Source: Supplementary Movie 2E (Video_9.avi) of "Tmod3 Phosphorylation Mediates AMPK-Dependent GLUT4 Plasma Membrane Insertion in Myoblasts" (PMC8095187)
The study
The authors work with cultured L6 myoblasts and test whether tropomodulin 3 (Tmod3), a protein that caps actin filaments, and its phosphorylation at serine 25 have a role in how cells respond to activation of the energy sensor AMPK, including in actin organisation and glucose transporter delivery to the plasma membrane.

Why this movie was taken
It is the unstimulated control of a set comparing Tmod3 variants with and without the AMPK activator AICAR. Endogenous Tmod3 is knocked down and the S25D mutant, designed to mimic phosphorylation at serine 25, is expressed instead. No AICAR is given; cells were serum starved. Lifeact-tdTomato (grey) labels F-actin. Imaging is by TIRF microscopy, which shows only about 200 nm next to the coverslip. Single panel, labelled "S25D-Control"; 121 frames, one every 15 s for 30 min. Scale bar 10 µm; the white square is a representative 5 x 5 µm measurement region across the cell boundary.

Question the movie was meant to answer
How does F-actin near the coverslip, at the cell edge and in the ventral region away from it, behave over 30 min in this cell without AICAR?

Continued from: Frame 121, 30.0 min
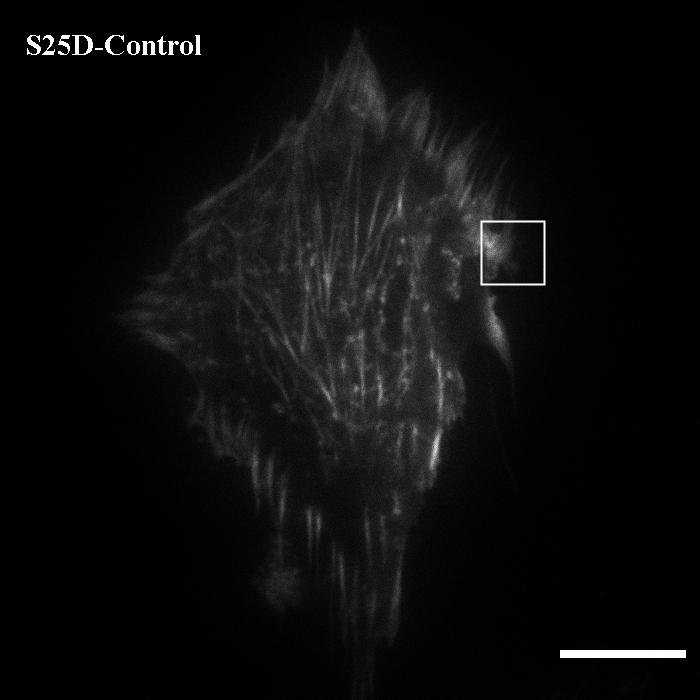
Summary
This L6 myoblast combines a slow, anchored actin scaffold with faster cortical and edge networks. Long stress fibres, probably myosin-tensed and adhesion-anchored, dominate the ventral side at 0 min. The main central bundles keep their positions, but the array thins, most clearly after about 14 min: bundle contrast falls by roughly 40% by 24 min and beading becomes common. Tapered-end bundles lose about half their signal by 10 min. Upper ventral actin does not dim, so these are local losses, not bleaching. Over the central fibres, diffuse F-actin is thick at the start, then builds and clears nine more times, peaking near 3, 6.3, 10, 12.5, 15.5, 19, 22, 25.6 and 29 min, the last weaker. This suggests pulsed cortical assembly, although membrane moving toward the glass could look similar.

The edge gains on one side and loses on the other. The lateral lobe advances about 3 µm by 10 min, the bay beside it fills by nearly 3 µm around 4–5 min, and the lobe tip then draws back about 1 µm and becomes streaky. On the opposite side, an inner marginal bundle fades and the margin retracts by roughly 5 µm, mainly between 8 and 15 min. Late on, a new actin fan about 4 µm wide grows at the end of a thin strand beside the tapered end. Total cell area changes by only a few percent.

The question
The movie answers this for one cell. In this S25D cell without AICAR, edge F-actin changes continually but locally. In the measurement square, its mean signal halves and its centre shifts inward by about 0.7 µm over 30 min; a faint bulge low on the boundary, present from the start, pushes out by about 0.5 µm near 20.8 min and fades by 24 min. There is no sustained advance. Ventral F-actin away from the edge pulses over the fibres about every 3.3 min (range about 2.6–3.9) and ends dimmer and more punctate. The neighbouring cell loses nearly all its signal after 8 min, but this cell does not follow, so that is probably the neighbour withdrawing or lifting. Companion cells (scrambled, wild-type and S25A controls, and S25D with AICAR) show isolated local brightenings but no comparable repeating pulse. With one field per condition, this cannot show what S25D causes.

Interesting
Ventral actin pulses recur fairly regularly and almost in unison across the array; the lower part leads in some rounds and the upper part in others. They could reflect an excitable network, like the Rho and myosin pulses of other adherent cells (PMC7710677) or an Arp2/3-driven one. I am sure of the recurrence, but only moderately sure that it is assembly. Imaging Lifeact with a membrane marker in TIRF, plus a RhoA sensor and CK-666 or a ROCK inhibitor, would separate assembly from membrane approach.

Long bundles become beaded while puncta gather among them, clearest at 30.0 min. Filaments may be lost locally, perhaps through altered pointed-end capping, or endocytic patches may line up along the bundles. I am confident of the pattern, not the cause. Tagged Tmod3, tropomyosin and clathrin, compared between wild-type and S25D, would test this.

The edge below the square retracts into an arc as the inner bundle fades, leaving a thin strand like a retraction fibre. Adhesion loss may let tension pull the margin inward. I am fairly sure of the retraction, less sure of its cause. Imaging paxillin with a membrane marker, and laser-cutting the bundle, would test it.

